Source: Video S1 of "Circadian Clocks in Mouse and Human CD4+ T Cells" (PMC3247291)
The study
The authors measure clock gene expression and immune responses over the day in human CD4+ T cells, fresh and in culture, and use reporter mice to follow a clock protein in living thymus tissue and T cells.

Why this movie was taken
It is a first test in a primary lymphoid organ, made before the work on purified T cells. A 200 µm thymus section from a male heterozygous PER2::LUCIFERASE mouse was cultured on a membrane at 37°C in medium with luciferin, with no stimulation mentioned. The mouse makes the clock protein PER2 fused to firefly luciferase, so emitted light (white on black) reports PER2 level. Single panel, Olympus LV200 luminescence microscope, 10-fold magnification. One frame per hour, 120 frames, about 5 days; the printed clock appears to be minutes:seconds, ending at 7140 min (119 h). Scale bar 0.1 mm. No tissue regions are labelled in the frames.

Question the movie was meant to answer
How does light emission from the slice behave over several days in culture, and which parts of the slice does it come from?

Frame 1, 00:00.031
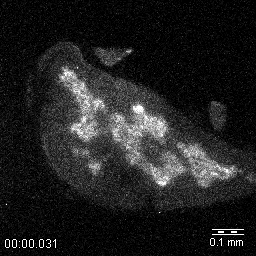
The thymus slice is alive and already making PER2::LUCIFERASE at the start of culture, far more strongly in some compartments than others. A thymic lobule normally has an outer cortex, densely packed with immature thymocytes in an epithelial mesh, around a branching medulla where more mature T cells meet medullary epithelium, dendritic cells and macrophages. In clock-bearing cells generally, CLOCK and BMAL1 switch on *Per* and *Cry*; PER and CRY proteins then repress that drive and are degraded, giving a loop of about 24 hours. Light here follows the amount of fusion protein, provided cells have luciferin, ATP and oxygen. The experiment asks whether this loop keeps cycling in thymus cut off from the brain's clock and from hormonal signals, and in which regions.

Now the strongest emission comes from connected, branching islands deep in the slice, while the surrounding tissue and two small separate pieces glow weakly. This layout fits medulla inside cortex, though no marker confirms it. Because cortex is usually the more crowded zone, cell number alone probably does not explain the contrast; medullary cells, perhaps stromal, may carry more PER2 each. One time point cannot reveal clock phase or rhythm, and individual cells are not resolved.

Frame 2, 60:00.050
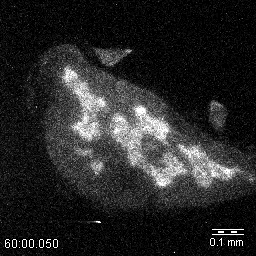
Within the first hour of culture, the slice's PER2::LUCIFERASE signal rises in every compartment. The presumed medullary islands gain the most light in absolute terms because they started brightest, but in proportion the gain is similar throughout: about 15-25% in islands, presumed cortex and the triangular fragment, and somewhat more in the oval one. No new compartment lights up, so cells already holding reporter are giving more light, rather than bright cells spreading outward.

PER2 made faster than it is degraded could do this in an hour, as on the rising limb of a clock cycle. Slicing and transfer to fresh warm medium can also induce *Per* acutely in other explants, and luciferin still soaking into a 200 µm slice would raise light without any change in PER2. The even proportional gain is what a shared cause such as luciferin loading predicts, but a common clock phase or a common *Per* induction would also give it.

The rounded end of the slice has also drawn inward by roughly 10–20 µm while the opposite end barely moved, probably as the cut tissue settles or contracts on its membrane. That slight compaction seems too small and local to explain the wider brightening.

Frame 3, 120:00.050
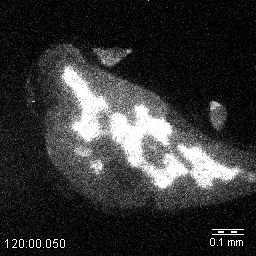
The slice's PER2::LUCIFERASE signal climbs faster in this second hour, and it does so in all compartments. The presumed medullary islands rise until most of their area saturates the display, so their true gain is larger than it looks. The presumed cortex reaches about 1.6-1.7 times its starting level, and the triangular and oval fragments about 1.5 and 2 times theirs, though from so low a base that they still look dim. The islands keep their branching outline and the dim gap enclosed by them persists, so cells are probably raising their output in place. The slightly fuller edges need only saturation and scattered light.

Where the display is not clipped, island margins gain only slightly more in proportion than the tissue around them. So near-uniform a rise is what luciferin loading would give, and it does not by itself show that PER2 is accumulating faster in the medulla. Synthesis outpacing degradation in a shared rising phase, or acute *Per2* induction by slicing across the tissue, fits as well; only a later fall and return would show cycling. The slice outline holds nearly steady, so compaction does not explain the rise.

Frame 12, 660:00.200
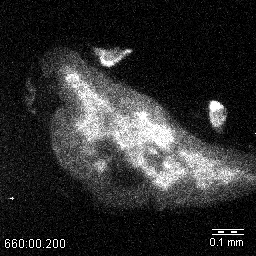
The presumed medulla has passed its PER2::LUCIFERASE peak and is now losing the protein faster than it makes it. Its islands stay saturated until about 6 h, hiding the exact peak, then dim progressively through 8-11 h while keeping roughly the same layout. The presumed cortex, which is not clipped, crests at about 4-7 h and also slips back. In known clock cells, PER/CRY repression cuts new *Per2* transcription while kinase-marked PER2 goes to the proteasome. A fading wave of slice-induced *Per2* would look similar, so a second rise is still needed to show cycling.

The detached fragments brighten until about 7-9 h, especially along one edge or end, and remain bright as the islands fall. Because they share the medium, general luciferin exhaustion is unlikely, though oxygen shortage or cell death deep in the thicker slice could contribute. The fragments may hold different cells or a later phase.

The slice narrows from both sides: the rounded flank and the straighter flank opposite each draw in another 20 µm or so, and the notch deepens, suggesting continued contraction or thymocyte loss. Borders between islands blur too.

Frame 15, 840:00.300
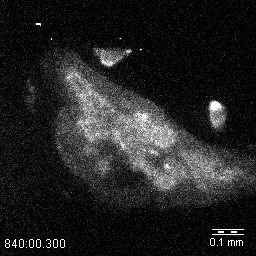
PER2::LUCIFERASE keeps falling across the presumed medulla, steadily each hour, until its islands have left display saturation and glow at a mid level by 14 h. Degradation is evidently still outrunning synthesis, as expected on the falling limb of a clock cycle. In other cell types PER2 turns over within hours, so a drop this fast needs no cell death. The islands fade together while keeping their layout, and the presumed cortex dims too, so cells across the slice appear to share roughly one phase.

Both fragments have now begun to dim, after the slice did. The triangular one loses light overall; the oval one's bright end remains saturated, but its unclipped part falls by about a fifth between 11 and 14 h. That fits a later phase there, though a slower decay of slice-induced *Per2* would also do it.

As the islands fade, a few foci roughly 10-20 µm across stand out, notably beside the enclosed gap. They were already bright earlier, so these are probably single large cells or small clusters holding PER2 longer. Both flanks draw in slightly further.

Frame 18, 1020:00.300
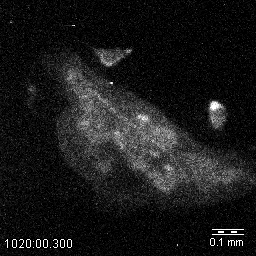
PER2::LUCIFERASE keeps draining from the whole slice through 17 h, so degradation still outruns synthesis and the trough has not been reached. The presumed medulla dims hour by hour and the presumed cortex fades with it toward background, while the island layout and the slice outline barely change. Loss of reporter within cells that stay in place explains this better than cell movement, although falling ATP or cell death in the thick slice could add to it.

The fragments follow later: the triangular one keeps dimming, and the oval one's bright end is only now starting to come off display saturation. They had lagged the slice on the way up too, so a later phase or slower kinetics there remains plausible.

As the general glow falls, a cluster near the slice's straighter flank stays bright and a faint line emerges along the medullary island, perhaps stromal or perivascular cells with more PER2. The focus beside the enclosed gap dims with its neighbours, so "holding PER2 longer" was too strong for that one.

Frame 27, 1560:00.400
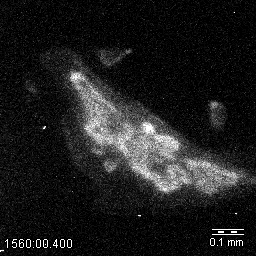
The presumed medulla now makes PER2::LUCIFERASE faster than it degrades it again: its islands bottom out at about 19-21 h, turn upward by 22-23 h and climb quickly through 26 h. With no stimulation or medium change mentioned, a second rise is what a self-sustained clock predicts: as PER2 is cleared, its repression lifts and CLOCK-BMAL1 can drive *Per2* again. A single slice-induced wave does not explain it, and recovery makes cell death or oxygen shortage unlikely as the main cause of the islands' fall. The period still needs a second peak.

The same branches, including the small round island, relight together with sharper borders, while the presumed cortex recovers little and its rounded flank fades. Thymocyte death there, common in culture, might thin the tissue and reduce scatter. The bright cluster near the straight flank shifts inward by about 30-40 µm, probably carried by compaction on that side, where the flank itself keeps drawing in.

Both fragments dim on past the islands' trough and level off at about 23-25 h, some 3-4 h after them. In shared medium this supports a later phase, though a stall could still mean failing cells until they clearly rise.

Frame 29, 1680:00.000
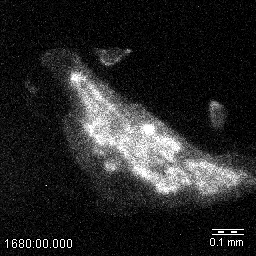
The presumed medulla keeps accumulating PER2::LUCIFERASE, still on the rising limb of its second cycle: the islands brighten in each of these two hours and approach display saturation again by 28 h. This climb comes about a day after the one that opened the culture, as expected if CLOCK-BMAL1 drive has returned. The peak is not yet reached, so the period stays open.

The presumed cortex now joins in. Its rounded flank and faint far end, nearly lost at 26 h, regain signal, more than light scattered from the islands readily explains. Cells there evidently survive, so my suggestion of thymocyte death was too strong; much of that fading was probably low PER2.

Both fragments have now turned upward, the triangular one by about a third and the oval one by about a fifth in these two hours. A trough some 3-4 h after the islands' favours a later phase over failing cells. The bright cluster stays in place and saturates, so its gain is hidden.

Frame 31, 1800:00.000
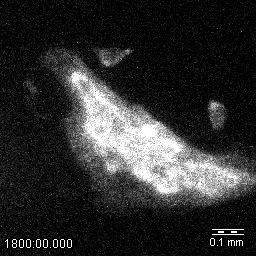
The presumed medulla is still making PER2::LUCIFERASE faster than it degrades it, so the second cycle has not visibly peaked at 30 h. Its islands brighten in both hours and merge into an almost continuous saturated area; the bright cluster now barely stands out because its neighbours have caught up, while the enclosed gap stays darker. The layout is kept, so cells are probably refilling with PER2 in place. The islands were last this saturated on the way up at about 2 h, but luciferin loading or slice-induced *Per2* may have shaped that first rise, so the interval is not a reliable period.

The presumed cortex also climbs, along both flanks and at the faint far end. Scatter from the islands contributes near their borders, but the distant end suggests local PER2 as well. The small round island gains little and blurs into brightening surroundings.

Both fragments now brighten modestly, the oval one more clearly than before, which strengthens the case for living cells on a later phase.

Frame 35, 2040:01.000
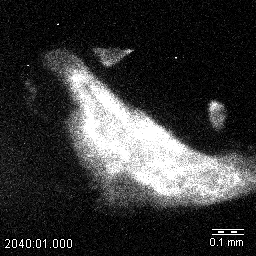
The slice is nearing the crest of its second PER2::LUCIFERASE cycle, with synthesis still ahead of degradation in much of the tissue. Saturation spreads through the presumed medulla mainly by 32-33 h, filling most of the enclosed gap, and its central parts change little by 34 h. That may be a plateau as PER/CRY repression builds, but the clipped display could hide a further rise.

Tissue along the straight flank keeps gaining and saturates by 34 h, while the far end and rounded flank brighten modestly. The straight flank has drawn in by about 60 µm since culture began, leaving the bright cluster and its island only some 50 µm from the margin. Much of this flank's light may therefore come from medulla now lying near the edge, with scatter adding to it; high output from cortex is possible but not shown.

At the first crest the saturated area began to shrink after about 6 h and had halved by 9 h; here it is still at its fullest 28 h after that first decline began. The first peak was therefore probably shifted by slicing, or this wave is broader.

Both fragments climb too, by about a quarter in the triangular one and two fifths in the oval one over these four hours, the oval one's bright end leading, still consistent with a later phase.

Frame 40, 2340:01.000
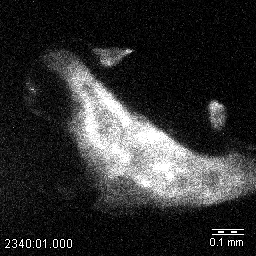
The slice has passed the crest of its second PER2::LUCIFERASE cycle, at about 34-35 h as far as the clipped display allows, and degradation now outruns synthesis. The end running out of view leaves saturation first, by 36-37 h, and the interior follows. The pattern that re-emerges is only partly the old one: the island nearest the far end now reads as two bright borders around a dimmer middle, and the enclosed gap is no longer distinct, with a bright focus close to where it lay. Contraction has displaced the central tissue by roughly 30 µm since 26 h, so some of this is tissue moving and overlapping; cells in the dimmer middle may also have turned downward earlier. Renewed PER/CRY repression of *Per2* would explain the overall fall without exhausted luciferin, because both fragments in the same medium hold steady or gain slightly.

Part of the straight flank and a few central foci stay saturated longest, either because they peak later or because they hold more PER2 to begin with. The presumed cortex dims less clearly, its outer margin hardly at all.

Dimming began roughly 28 h after the first decline, but slicing may have shifted that first peak, so a third cycle is needed to estimate the period. The fragments' failure to follow the slice down at once strengthens the case for their later phase.

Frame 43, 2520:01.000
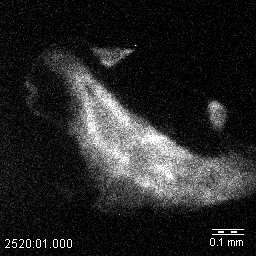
The slice is well down the falling limb of its second PER2::LUCIFERASE cycle. Degradation outruns synthesis hour by hour through 42 h, in the straight flank as well as the interior. That flank and the central foci, the last to stay saturated, shrink to small bright patches without moving, so their cells are losing reporter in place. They fall alongside their neighbours, so a higher PER2 level explains their longer saturation at least as well as a later phase. The presumed cortex now fades too.

The islands take about as long to leave saturation as after the first crest, so PER2 clearance is probably similar in both cycles. They reach this mid level some 28 h after they last did, but a taller or broader second wave would lengthen that interval, so it is not yet a period.

Both fragments now begin to follow, each losing about a tenth of its light while the core loses about a fifth. They crested at about 36-39 h, a few hours after the slice, as they did in the first cycle. A thin arc beyond the far end, perhaps capsule or connective tissue, becomes more continuous and still holds its signal, so it may share that later timing.

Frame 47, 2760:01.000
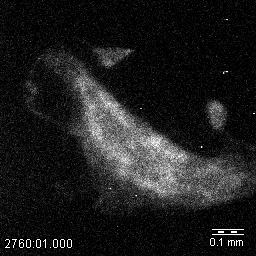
The slice is still clearing PER2::LUCIFERASE faster than it makes it and has not yet reached its second trough. From 42 to 46 h the presumed medulla dims gradually, its brightest foci losing the most light, so the islands stand out less from the tissue between them. The straight-flank patch remains among the brightest areas, in place, which fits cells with higher PER2. The rounded flank and far end, presumed cortex, fade toward background. The decline is shared across the slice, as expected while PER/CRY repression holds *Per2* transcription down.

Both fragments now dim clearly, by about a fifth in these four hours, with the oval one's bright end losing a quarter. Each also followed the slice down by several hours in the first cycle; a repeated lag supports a later phase there, although slower PER2 turnover could delay their fall too.

The thin arc holds its faint signal better than the nearby far end, and traces a more continuous margin, perhaps capsule or connective tissue on later timing. In mouse thymus the capsule is a thin layer of fibroblasts (PMC8362222).

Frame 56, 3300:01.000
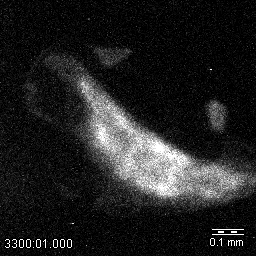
The slice has passed its second PER2::LUCIFERASE trough and entered a third rise. The presumed medulla bottoms out at about 47-49 h, turns up around 50 h and climbs faster through 55 h. Its main patches brighten and the straight-flank patch saturates again, so resident cells are refilling with PER2. That patch is probably the bright cluster of the earlier islands, now carried close to the margin: the straight flank has drawn in by about 100 µm since the start. A second recovery without any mentioned stimulation strengthens the case for a self-sustained loop in which PER/CRY repression lifts and CLOCK-BMAL1 drives *Per2* again.

The previous trough was at 19-21 h, so this cycle lasted roughly 27-28 h. Troughs escape display saturation, and the crest declines gave a similar interval. A period longer than a day is therefore plausible, though slicing may have shifted the first trough.

The triangular fragment keeps dimming to a low at about 54-55 h while the islands climb, and the thin arc fades a little; the oval fragment bottoms out at about 50-52 h and has begun to regain signal. Lagging the islands' trough by several hours again supports a later phase in the fragments. The far end and the rounded flank's outer margin stay low without a clear recovery, so gradual cell loss remains possible there.

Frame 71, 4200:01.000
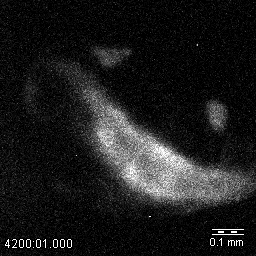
The slice has passed a third PER2::LUCIFERASE crest, at about 59-61 h, and its presumed medulla is again clearing the protein faster than it makes it. The bright straight-flank patch broadens to the crest, then shrinks again by 70 h. Roughly 26 h separate this crest from the second, close to the trough-to-trough interval, so the period of just over a day no longer rests on the first, slice-affected cycle. Renewed PER/CRY repression of *Per2* is the likely cause of the fall.

This crest is lower: darker gaps between islands remain visible where the second wave filled them. Damping in explants may reflect cells drifting out of phase or weaker cycling in each cell, but cell loss or declining luciferin could contribute. The far end fades with almost no recovery, and the rounded margin and arc weaken, so failing or lost cells there now look likelier, with slight inward contraction of the rounded flank.

A focus along that flank stands out as neighbours dim. Both fragments make a weak third rise, by about a fifth in the oval one and a quarter in the triangular one, cresting at about 64-66 h before slipping back. That is again some 4-6 h after the slice, so they keep cycling on a later phase, at low amplitude.

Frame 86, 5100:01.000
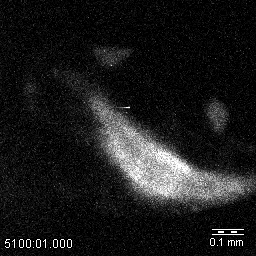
The presumed medulla has passed a third PER2::LUCIFERASE trough, at about 72-75 h, and is refilling in a fourth rise through 85 h. Synthesis again outruns degradation, as expected when PER/CRY repression lifts. This trough follows the last by roughly 24-27 h, so the earlier 28 h cycle probably included some slicing effect or a shifted first trough; the period looks closer to a day.

The dip is shallow: the straight-flank patch never loses its prominence before broadening and brightening again. That fits continued damping, probably as cells drift out of phase. The rounded flank has drawn in by another 20-30 µm, so compaction may add to the brightening by packing cells closer. The focus there merges into a bright band along the margin, and the islands are less distinct.

The far end and arc fade further without joining the rise, which favours failing cells over a delayed phase. Both fragments dim as the slice climbs, as in earlier cycles, though gradual decline now fits too.

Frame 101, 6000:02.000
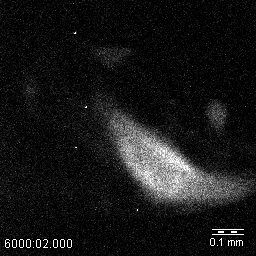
The presumed medulla has passed a fourth PER2::LUCIFERASE crest, at about 84-87 h, and then slowly loses reporter to a shallow low by roughly 95-98 h. This crest comes about 25 h after the third, so a loop of about a day, or slightly more, still explains the timing. The fall is small, about a tenth in the core: the straight-flank patch and the opposite band dim but stay distinct, and by 100 h no clear new rise is visible. Cells drifting out of phase would flatten the tissue total this way even if each kept cycling, though individual cells are not resolved.

The slice is also shrinking. The rounded flank draws in by some 40 µm, and the bright neck toward the far end moves inward before fading, so contraction adds to signal loss. Packing may hold up brightness in the core, making the dip look shallower than the true PER2 fall.

The triangular fragment fades without the delayed rebound a later phase predicts, so gradual cell decline now looks likelier there; the oval one dims less, after a brief pause near 85-90 h.

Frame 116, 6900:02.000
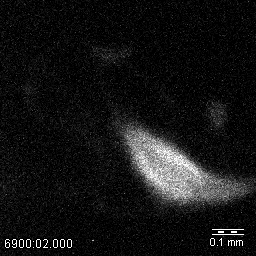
The core of the slice makes a weak fifth PER2::LUCIFERASE rise. Its light per area climbs by about a tenth from a low near 97-100 h to a crest at about 109-110 h, most visibly in the two flank bands, then levels off and dims slightly by 115 h. That crest comes about 25 h after the fourth, fitting a loop of about a day, and the low amplitude fits cells drifting further out of phase. It is weaker evidence than the earlier cycles, because total light from the core only holds level through the rise while the tissue contracts: the neck withdraws by some 60-70 µm and the rounded flank by about 40 µm, which could concentrate light without more PER2 per cell. The end running out of view, farther from that retreat, brightens and dims on the same schedule, which favours a real wave.

The bands now frame a dimmer center, and the original branching islands can no longer be traced. Cells near the edges may be better supplied with oxygen, or the contracting tissue may be thicker there.

Both fragments and the arc keep fading. The oval fragment now dims clearly, by about a third, without a rebound, so late in culture gradual loss of cells or of their reporter output explains it better than another delayed cycle.

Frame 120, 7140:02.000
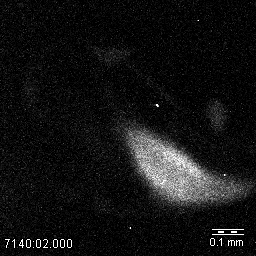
The core of the slice is slowly losing PER2::LUCIFERASE after its weak fifth rise. Both flank bands dim by 119 h, the one along the rounded flank more clearly, so the tissue looks more even while its outline draws in by only about 10 µm. With so little contraction, a drop in reporter output explains the fading better than tissue leaving the area. The fall could be the next clock decline or general run-down, and the movie ends before a trough could tell them apart. Both fragments stay faint, without a rebound, and the brief bright specks are probably detector hits, not cells.

Over five days, isolated thymus with no stimulation mentioned shows four clear PER2 waves and a weak fifth. The first interval is about 28 h and may carry an effect of slicing; later crests come roughly 25-26 h apart, which supports a local clock. The strongest cycling comes from the presumed medulla. Damping fits cells drifting out of phase plus gradual cell loss, but the movie identifies neither the cell type nor individual rhythms.

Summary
Thymus cells carry their own clock: CLOCK-BMAL1 drives *Per2*, and PER/CRY proteins then repress it until they are degraded. That mechanism is known from other work; the movie shows only the PER2::LUCIFERASE level. The slice starts with reporter concentrated in branching, medulla-like islands. In the first two hours every compartment brightens by a similar factor, so luciferin loading or slicing may shape this first wave. It crests at roughly 4-6 h and falls to a trough at 19-21 h. Further crests come at about 34-35, 59-61 and 84-87 h, with troughs at about 47-49 and 72-75 h and a shallow low at 95-98 h. A weak fifth rise crests at about 109-110 h. Repeated recovery without a mentioned stimulus supports a local clock; the first interval is about 28 h and later crests are 25-26 h apart. In other explants the culturing procedure itself can shift PER2::LUC phase (PMC3479129). Waves weaken after the second, as cells drift out of phase, cycle more weakly or die; the movie cannot separate these. Meanwhile the tissue contracts: the straight flank draws in by about 0.1 mm in the first 54 h, the far end retreats by roughly 0.3 mm over the movie, and the presumed cortex fades.

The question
The movie answers this partly. It clearly shows emission from the thymus rising and falling repeatedly, with four clear waves and a weak fifth about a day apart, damped after the second: compare the low at 20 h, the strong crest at 34 h and the late, contracted core at 119 h. The first frame shows the strongest source best, the branching interior islands, with weaker output from surrounding tissue and fragments. Surrounding tissue and fragments also rise and fall, so cycling is not confined to the islands. At 34 h the straight flank glows strongly too, but contraction had brought islands close to that edge, so this does not show bright cortex. No marker confirms medulla or cortex, single-cell rhythms are unresolved, and saturation plus contraction limit estimates of amplitude and period.

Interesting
1. The fragments cycle a few hours behind the slice. They crest at about 7-9, 36-39 and 64-66 h, with troughs at 23-25 and 50-55 h, some 2-7 h late each time, then fade without a fourth wave. The arc beyond the far end is also late in the first two waves. They may contain cells with a later phase, or be less exposed to whatever set the slice's phase. The lag is clear, its cause uncertain. Test: unsaturated traces from each piece, then staining for tissue identity.

2. Medulla-like islands hold more PER2 from the start. Stromal cells could be the main source, especially as many thymocytes probably die in culture; in mouse thymus, fibroblasts are concentrated in medulla and capsule (PMC8362222). Low confidence about cell type. Test: stain the imaged slice for keratin 5, keratin 8, podoplanin, CD4 and CD8, or record thymocyte-depleted stroma.

3. The core contracts while the faint arc beyond its far end stays in place, and two bands along the flanks replace the islands. The arc may be anchored capsule. The straight-flank band probably includes an island carried to the margin, since the bright cluster can be followed most of the way there; better oxygen or thicker tissue at the edges could add to both bands. The retreat is clear, its cause uncertain. Test: death and hypoxia stains, a constitutive luciferase control, and higher oxygen.

